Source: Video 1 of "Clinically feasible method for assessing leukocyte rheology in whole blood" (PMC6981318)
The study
The authors draw fresh human whole blood by suction through a silicon microchannel chip designed to mimic the human microvascular network. They test whether comparing blood in heparin with blood in heparin plus EDTA-2Na (which scavenges Ca2+ and Mg2+) can be used to assess leukocyte rheology.

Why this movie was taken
It shows the heparin-only condition, in which calcium is not scavenged; Video 2 shows blood from the same subject with EDTA-2Na added. The donor is a 30-year-old healthy male current smoker (haematocrit 47). Suction is −30 cmH2O. No dye or fluorescent marker is described; a silicon dioxide film on the chip gives phase contrast that makes transparent leukocytes and platelets visible. By design, each capillary is 60 µm long, 7 µm wide and 4.5 µm deep, and connects an arteriole channel to a venule channel. One view, with two horizontal rows of parallel narrow channels. Flow direction, frame interval and magnification are not stated; no scale bar or clock is visible.

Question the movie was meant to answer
How do the blood cells, especially leukocytes, behave in and around the capillary channels in heparinized blood?

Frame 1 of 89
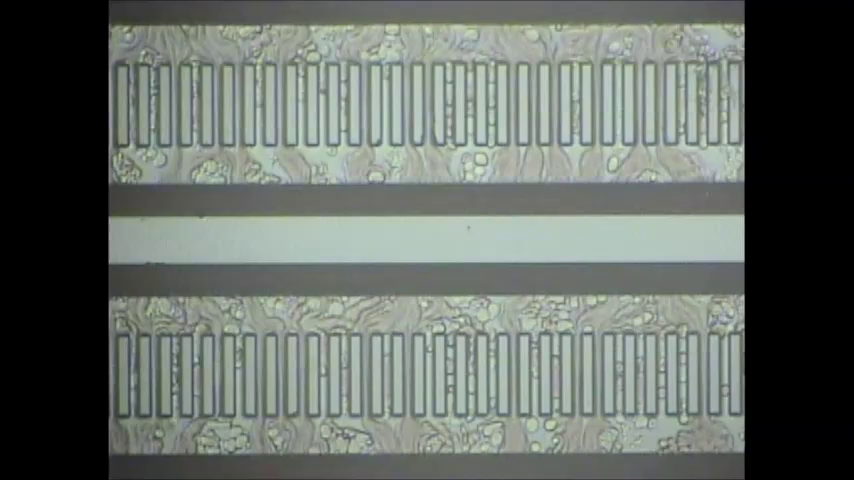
Fresh heparinized blood is being drawn from an arteriole channel to a venule channel through parallel capillaries 7 µm wide and 4.5 µm deep. Red cells, flexible biconcave discs, fold and slip through such gaps easily. Leukocytes are rounder, larger and less deformable; in other work, neutrophils are held for long periods in lung capillaries that red cells cross with little delay [PMC3603890]. Heparin blocks coagulation but leaves Ca2+ and Mg2+ available, so leukocyte integrins and platelet αIIbβ3 can still bind their ligands. The movie therefore probes how leukocytes pass or lodge when cation-dependent adhesion remains possible; there is no endothelium, so cells can stick only to each other or to the protein-coated chip.

The blood is already well into obstruction: about 33 of the 58 fully visible capillaries hold slowed, separately visible cells instead of a smooth stream. In several, an elongated pale body fills the width, probably a deformed leukocyte; the smaller cells in line with it may be red cells caught in the stalled column, and granular material may include platelets. Red cells appear as smeared streams converging on and leaving the open capillaries. Below each row these streams fan out between clear, plasma-filled areas, suggesting this is the outlet side. Pale cells also cluster in the wider channels on both sides, probably as leukocyte or leukocyte–platelet aggregates. Whether they are firmly attached needs later frames.

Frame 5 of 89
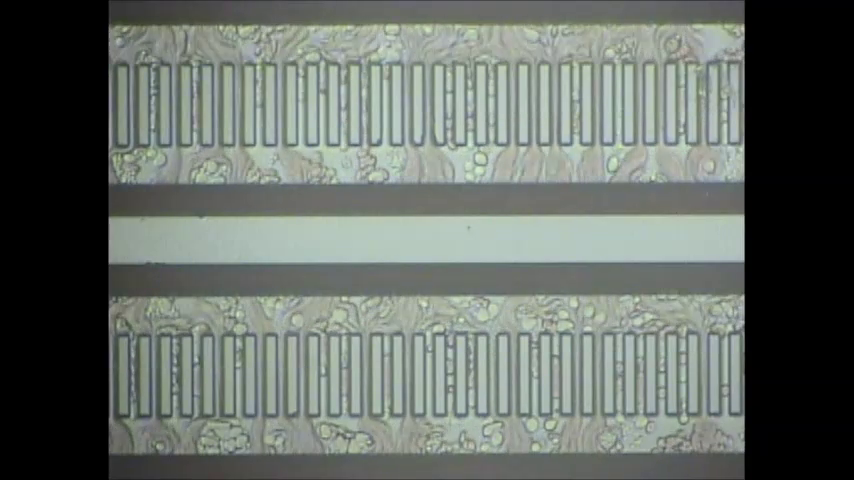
A lodged leukocyte is being pushed out of its capillary, so the plugging can be reversed, at least here. Near one end of the upper row, a pale cell bulges from the lower mouth of a capillary, comes free and rounds up in the wide channel. Red cells then fan out from that mouth around it, so flow through this capillary has resumed. This confirms that the lower side is the outlet. The release probably came when the pressure drop across the plug overcame wall friction and any adhesion; the cell's cortical tension would then round it up.

Elsewhere, an oval pale cell and several large clusters in the outlet channels hold their places while red-cell streams shift around them. That makes firm attachment to the chip or to each other more likely, probably through cation-dependent integrins, although eddies or weak local flow could also hold them. Many stacked capillaries remain blocked, so flow is redistributed rather than restored.

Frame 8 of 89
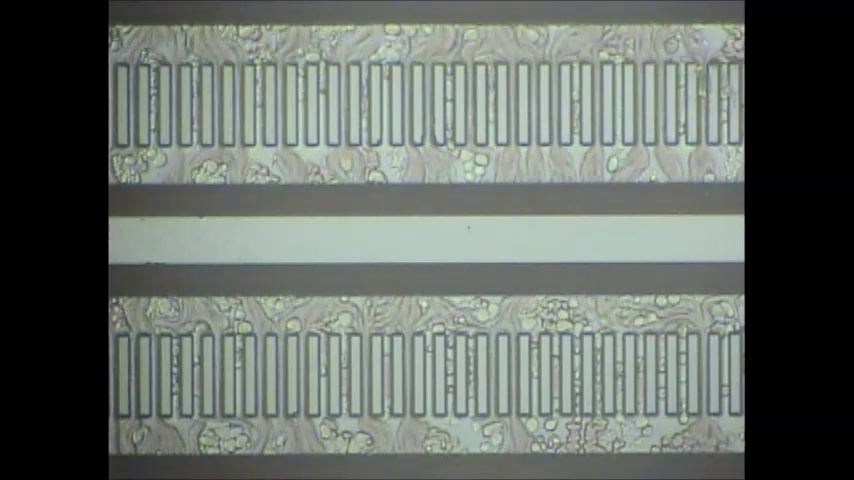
Single leukocytes now open some capillaries and close others, so perfusion keeps moving around the network. In the upper row, a pale leukocyte bulges from a capillary's outlet, slips free and rounds up; red cells pour out around it while it drifts slowly across the outlet channel. Further along, a cell pushed out of another outlet comes to rest against pale cells already there, and the capillary behind it carries flow again. That fits leukocyte–leukocyte adhesion, though slow flow beside the outlet could also hold it. A near-end capillary in the lower row clears in the same way.

Toward the far end of the lower row the opposite happens. A rounded pale cell crosses the inlet channel and settles on a capillary entrance; within about a frame the red cells in that capillary change from a smeared stream to a file of separate, resolvable cells, and a neighbour stalls at the same time. The red cells in the file lie downstream of the leukocyte, so they have probably slowed because their inflow is cut off, not because they are stuck themselves. More separate cells gather above these entrances, some pale, so several leukocytes may be involved. Plugging here thus begins at the entrance, before any stiff cell is inside.

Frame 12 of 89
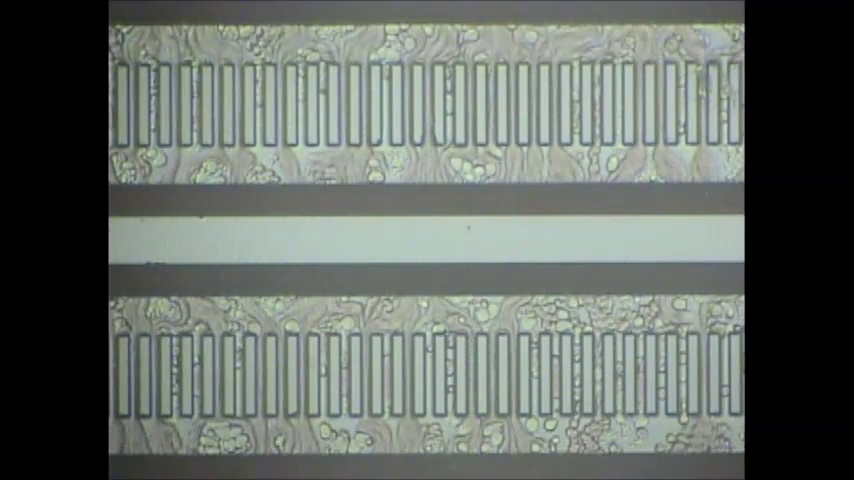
Leukocytes released from capillaries can be held downstream, while another one closes a new entrance. In the upper row, a pale, probable leukocyte emerges from a stacked capillary, rounds up, then drifts across the outlet channel and stops against a cell already held there. Red cells then stream past both, so this capillary has reopened. A nearby grape-like cluster flattens and its cells shift as a neighbouring capillary clears and streams pass on both sides, yet it stays together. Holding against flow on both sides makes adhesion to each other and the chip more likely than a sheltered eddy, though the molecules remain inferred.

Further along the upper row, a pale cell that had been sitting beside a streaming capillary moves onto its entrance. The red cells below become a visible file and trail from the outlet as a slow string, so the string is outflow that has lost its drive, downstream of the plug. In the lower row, a middle capillary clears as a pale cell bulges out and rounds up. Near it, separately visible cells crowd more of the inlets. Some of this crowd is probably slowed red cells rather than leukocytes, so the growing stasis need not mean an equally growing leukocyte aggregate.

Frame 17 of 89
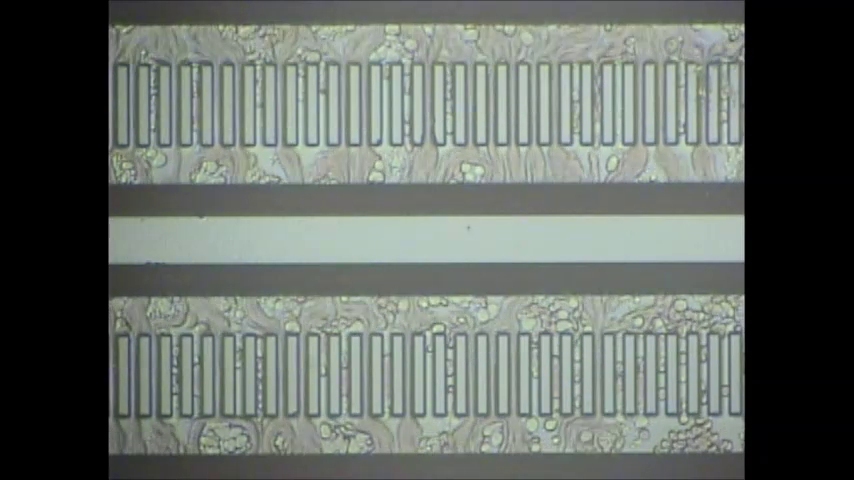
The low-flow region in the lower row has shifted along the network rather than simply growing, so this stasis is at least partly reversible. The crowd at the inlets splits, with pale probable leukocytes and slowed cells on either side of a gap. Through that gap red cells stream into a capillary that had been filled; its pale cell moved down it and left at the outlet, so exit of a leukocyte probably restored the flow. Farther along, cells crowd more inlets, another capillary fills with a file, and red cells at the outlet become resolvable.

New plugs also form elsewhere, and a leukocyte can be seen starting them. In the upper row, two rounded pale cells drift through the inlet channel past a persistent cluster; one lodges in the capillary beside it while the other waits above. The capillary then fills with a file and its outlet stream thins, so passing cells rather than the cluster probably supplied this plug. Toward the near end of the lower row, a pale cell seats on an entrance and the red cells below it form a file. One outlet cluster loses cells while its core holds, so adhesion varies in strength within it.

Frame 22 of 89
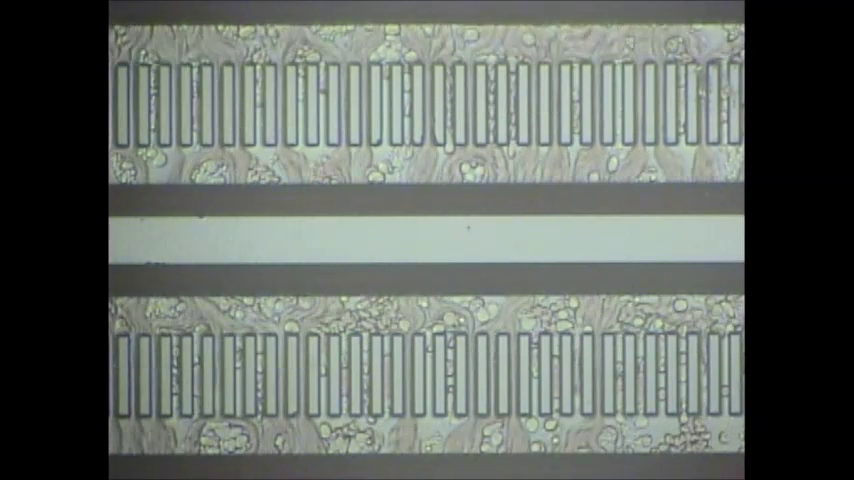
Plugging now spreads into the middle of the upper row, and the order of events shows the cause. Rounded pale cells, probably leukocytes, drift through the inlet channel onto two nearby entrances, and each capillary fills with a file of separate cells within about a frame of its leukocyte seating. The leukocytes are upstream of these files. The small, elongated cells now leaving one of the outlets singly are therefore probably red cells that were already in the channel, slowed when inflow was throttled. In a capillary plugged earlier nearby, by contrast, a larger pale body has travelled down to the outlet and now protrudes, with red cells packed behind it.

Further along, a pale cell leaves another filled capillary and its stream returns.

In the lower row, a pale cell settles on a middle entrance; that capillary fills and separate cells crowd the inlets where streams ran. Rounded pale cells linger beside this crowd, one drifting slowly toward an entrance, consistent with drag against the shallow walls or transient adhesion. Farther along, part of the earlier inlet crowd gives way to streaks and the large outlet clump loosens as flow returns. In contrast, the small pale outlet cluster in the upper row holds as streams bend around it.

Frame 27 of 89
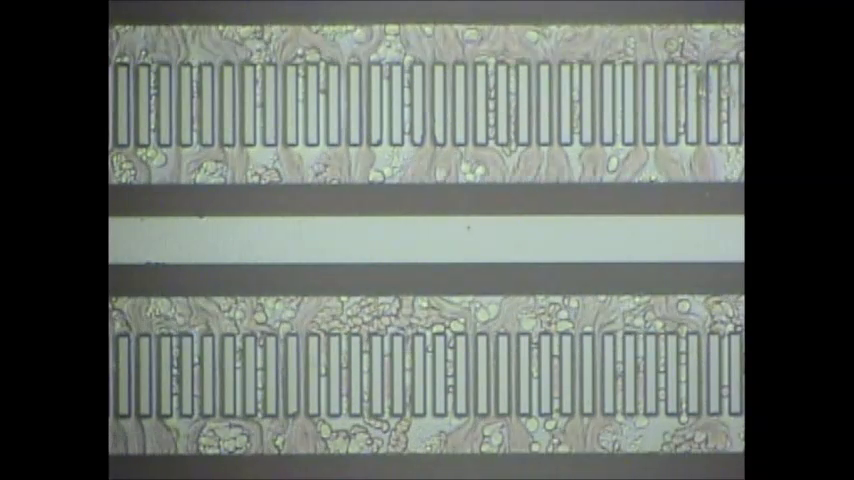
The middle of the upper row partly recovers as stasis widens in the lower row. The leukocyte protruding from one stacked capillary is released and rounds up within about a frame; the red cells behind it stream out at once, so this single cell was the plug. It then drifts across the outlet channel. In one of the two neighbouring capillaries a pale, sausage-shaped leukocyte has entered and creeps downstream with red cells ahead of it; in the other the leukocyte still sits at the entrance. The same suction thus moves different cells at different rates.

In the lower row, the pale cell that was drifting toward an entrance seats there. Its capillary fills with a file and its outlet stream condenses into a slow, cohesive-looking string of red cells, left with little flow behind them. The inlet crowd extends across adjacent entrances; most of it is probably stalled red cells backing up, with a few leukocytes. Farther along, a pale cell leaves another filled capillary, rounds up, and smeared streams replace much of the resolvable crowd at that outlet. Opposite changes within one row point to local plugging rather than a general loss of suction.

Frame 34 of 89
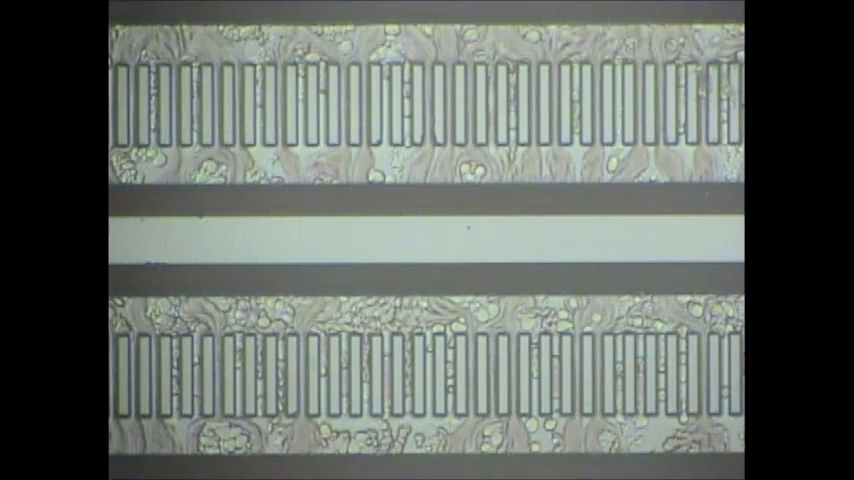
The lower row loses another path while the upper row regains one, so clearance and plugging still run side by side. In the lower row, a rounded pale cell that had been perched beside an entrance moves onto it, and the capillary below fills with a tightly packed file while the next one keeps streaming. The leukocyte then squeezes in behind these red cells and pushes slowly downstream. In the middle capillaries plugged earlier, the pale bodies can also be followed as they creep along, with a growing column of red cells behind and a shrinking one ahead. A plug therefore moves even though flow through it looks stopped.

Above these capillaries, part of the resolvable inlet crowd becomes streaked again although the plugs remain. Red cells are therefore probably sliding sideways toward open entrances. The cohesive-looking string at the outlet shortens and breaks up, favouring weak contacts over firm adhesion.

In the upper row, one of the two neighbouring files clears after its leukocyte slips from the entrance into the channel, whereas the other cell is still creeping toward its outlet, so resistance differs from cell to cell. The rounded outlet cells nearby hold as streams pass them, consistent with adhesion.

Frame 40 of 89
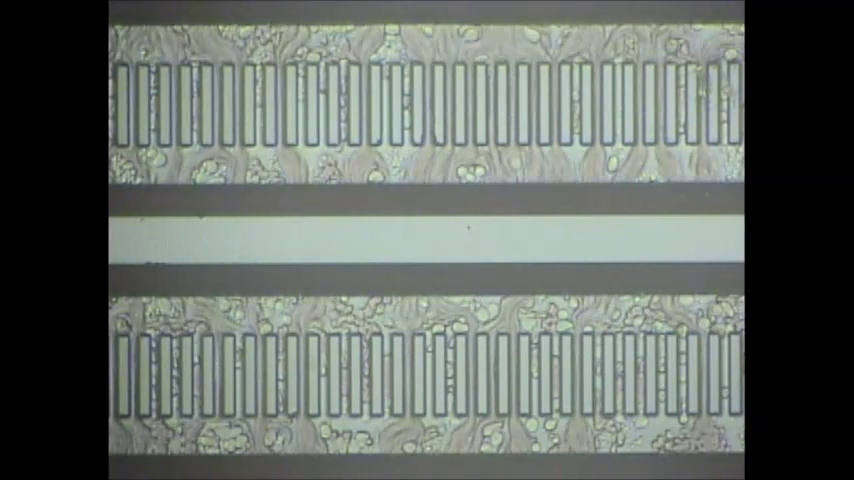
Leukocytes are clearly the controlling plugs in several capillaries, because their exit restores flow. In the lower row, a leukocyte that has crept the length of a middle capillary emerges and rounds up at its outlet. Red cells then stream around it, and the stalled inlet crowd above is drawn into converging streams. A second filled capillary beside this crowd clears about a frame later, again with a rounded pale cell just downstream. In the upper row, the persistent one of the two neighbouring files also clears as its leukocyte leaves, so that plug was slow rather than permanent.

New plugs keep pace. In the upper row, a rounded pale cell drifts through the inlet channel onto a streaming entrance and deforms into it; the red cells below turn into a file in the next frame. It came as a single passing cell, not visibly from a cluster. In the lower row, a pale cell likewise closes a capillary farther along, and one at the near end fills late. The grape-like clump that becomes distinct at an upper-row outlet, beside the newly plugged capillary, consists of small resolvable cells. Most are probably red cells pooling because their flow has stopped.

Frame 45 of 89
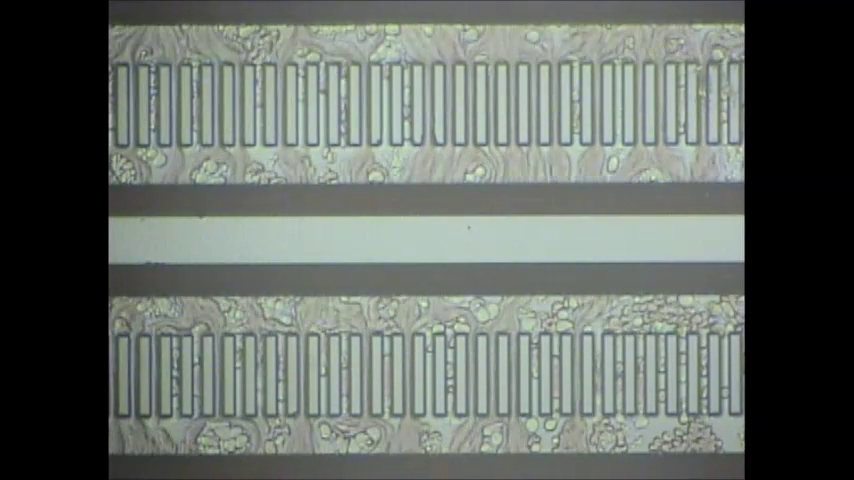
The lower row shifts its perfusion from the far end toward the middle and near end. At the far end, a rounded pale cell seats on the entrance of a capillary that had still been open, and the channel fills with a file at once. Separate cells then pack the neighbouring inlets, while the outlet stream below condenses into a clump of resolvable cells beside cleared plasma. The clump is probably red cells left without flow downstream of the leukocyte; in other work, plasma proteins such as fibrinogen promote red-cell aggregates, which matter most at low shear [PMC8914209], and this could help hold it together.

In the middle, the leukocyte that had crept through a blocked capillary reaches the outlet, and the inlet crowd turns back into converging streams; red cells sweep around pale cells that had sat in plasma below. A near-end file clears after only a few frames, so that cell passed quickly.

Most upper-row files persist, but one group of pale outlet cells loses a member as streams pass, and a clump of slowed red cells thins. Their contacts therefore yield under flow, unlike the nearby oval cell, which stays put. This favours attachments of different strength.

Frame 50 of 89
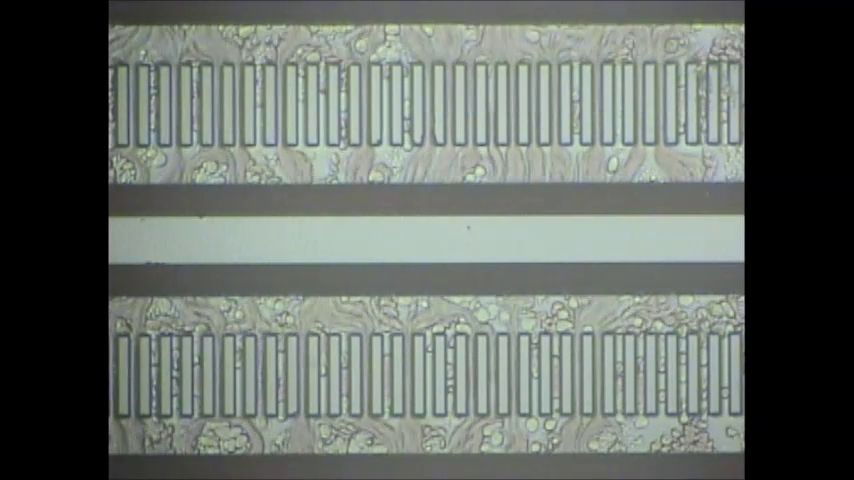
Slowed red cells drain away from the far-end inlets of the lower row, but the plugs below them persist. The dense crowd of separate cells there thins and becomes streaked, although most of the nearby files remain and the clump at their outlet stays beside clear plasma. The red cells are therefore probably being drawn sideways toward open capillaries. In the most recently blocked of these channels, the leukocyte has squeezed inside and advances slowly, so its plug is moving although flow has not returned.

Flow also trades places elsewhere. In the lower row, a capillary toward the far end clears early, while one at the near end gains a file beside an already blocked neighbour. Near the far end of the upper row, a rounded pale cell drops onto a streaming entrance, and the red cells below become a file that drains into a slow string. In the middle of the upper row, small cells leave one stacked capillary singly: red cells pushed out ahead of a pale leukocyte that creeps down behind them. That explains the slow outflow better than an eddy would. The grape-like outlet clusters nearby largely keep their places as streams bend around them, consistent with lasting cell–cell or cell–chip adhesion.

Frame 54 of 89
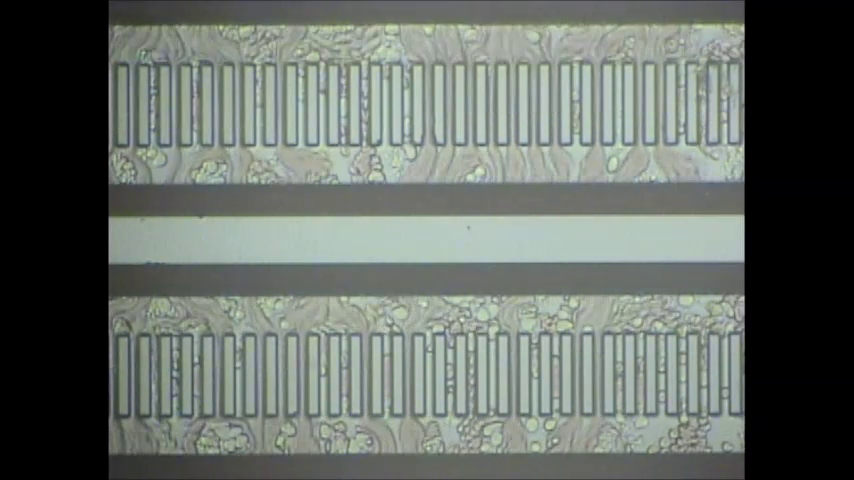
Plugging spreads in the middle of both rows while near-end capillaries in the lower row reopen, so blood is again rerouted. In the upper row, a pale cell drifts down the inlet channel past the persistent cluster and is drawn into the entrance beside it. The capillary fills with a file late in the interval, and within about a frame its outlet stream condenses into a compact clump of resolvable red cells against a pale cell already held there. The plug thus came from a single leukocyte, whether or not the cluster had held it earlier.

In the lower row, a pale cell perched at an entrance slips in and that middle capillary fills, next to one already blocked; a larger leukocyte then seats on the adjoining entrance. Below the second one the channel empties of red cells and holds mainly plasma, so very little leaks past this cell. Separate cells crowd both inlets, and resolvable cells collect at the first outlet, giving stasis on both sides of the plugs. Toward the near end, files clear and pale cells are left below an outlet, so probable leukocytes again linger after release. Another pale cell stays above the middle inlets as red cells stream past, suggesting transient adhesion or sheltered flow.

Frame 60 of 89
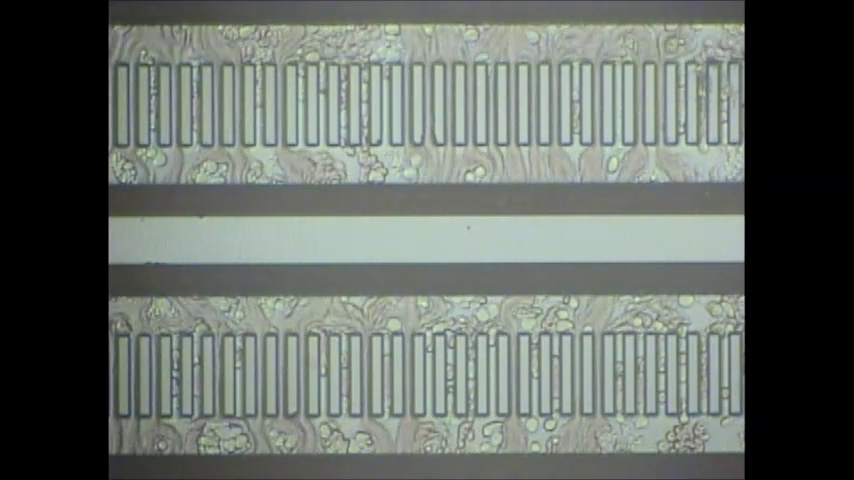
A slow plug yields in the middle of the upper row, again pointing to a leukocyte as the limiting cell. A pale cell protrudes from the stacked capillary's outlet for most of the interval, comes free near the end, and leaves rounded cells in plasma just downstream. The capillary clears, though red cells have hardly filled that plasma pocket yet. The file and slow clump nearby remain. Another upper outlet stream partly condenses into resolvable cells while red cells still pass beside it, suggesting pooling in slack flow.

At the far end of the lower row, the files persist while plasma opens among the inlet cells and the outlet clump becomes more compact. Unfed by new cells, the clump stays cohesive, so low-shear red-cell aggregation is plausible, though leukocytes or platelets could help bind it.

Above the middle inlets, the lingering pale cell drifts slowly toward the entrances as red cells converge around it, favouring transient adhesion or sheltered flow over permanent attachment. One near-end file also clears.

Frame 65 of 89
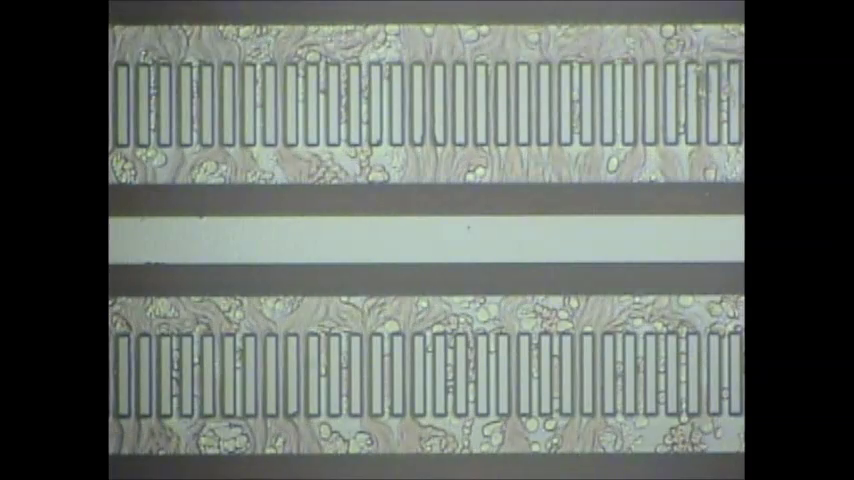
Two plugged capillaries reopen as their leukocytes leave, and flow recovers around other obstructions that stay in place. Near the far end of the upper row, a pale leukocyte that had passed down a filled capillary emerges early, rounds up and drifts slowly to the edge of the outlet channel while red-cell streams move in around it. At the far end of the lower row, another bulges from its outlet and comes free late, and the capillary behind it loses its file. Both cells move much more slowly than the red cells streaming by, which fits drag from shallow walls or brief adhesion.

In the middle of the upper row, the clump of slowed red cells loosens and streaks reappear beside it. Its contacts are therefore weak, which favours shear-reversible red-cell aggregation over firm adhesion.

At the far end of the lower row, part of the inlet crowd is drawn into streams that converge on the open neighbours, yet most of the files beneath persist. A mixed cluster farther toward the middle keeps its pale cells, with some darker, probable red cells among them, as flow passes alongside. Leukocyte–leukocyte adhesion could anchor this group and trap red cells, though shelter above blocked entrances could do the same.

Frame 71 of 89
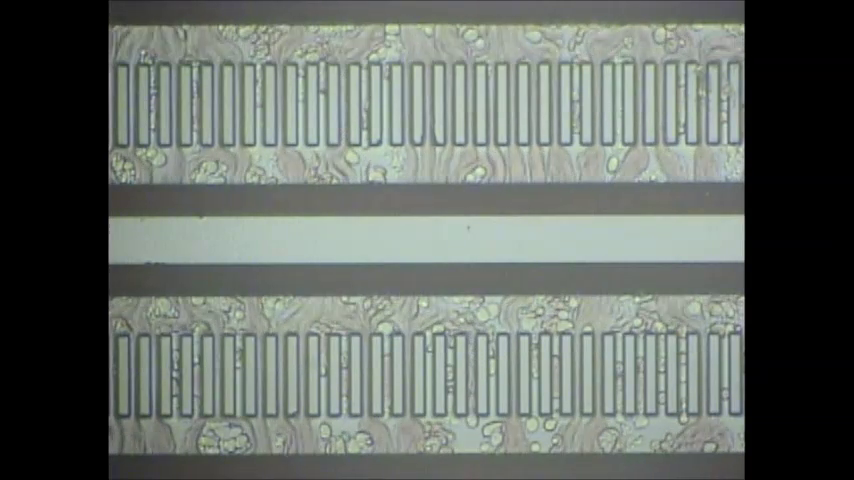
A leukocyte again proves to be the limiting plug in the middle of the upper row. The pale body that had crept down a stacked capillary emerges late and rounds up at the outlet; the file clears and slowed red cells nearby begin to streak again. The neighbouring file persists. The short string below it breaks up and mostly disappears, so those contacts are weak.

At the far end of the lower row, the compact outlet clump loosens early and gives way to a broad red-cell stream from the capillary whose leukocyte has just left, although most neighbouring files remain. Dispersal under this flow favours reversible red-cell aggregation, although weak leukocyte or platelet links remain possible.

In the middle of the lower row, a pale cell now protrudes from a filled capillary. In the channel beside it, a leukocyte that had sat at the entrance is now fully inside, deformed to about 11 µm long, and has advanced to about midway with red cells packing in behind and only plasma ahead. It moves faster once inside, so entry was probably the harder step. Plasma below both remains poor in red cells, consistent with continued plugging. The large outlet cluster nearer the other end holds as streams pass, supporting stronger adhesion there.

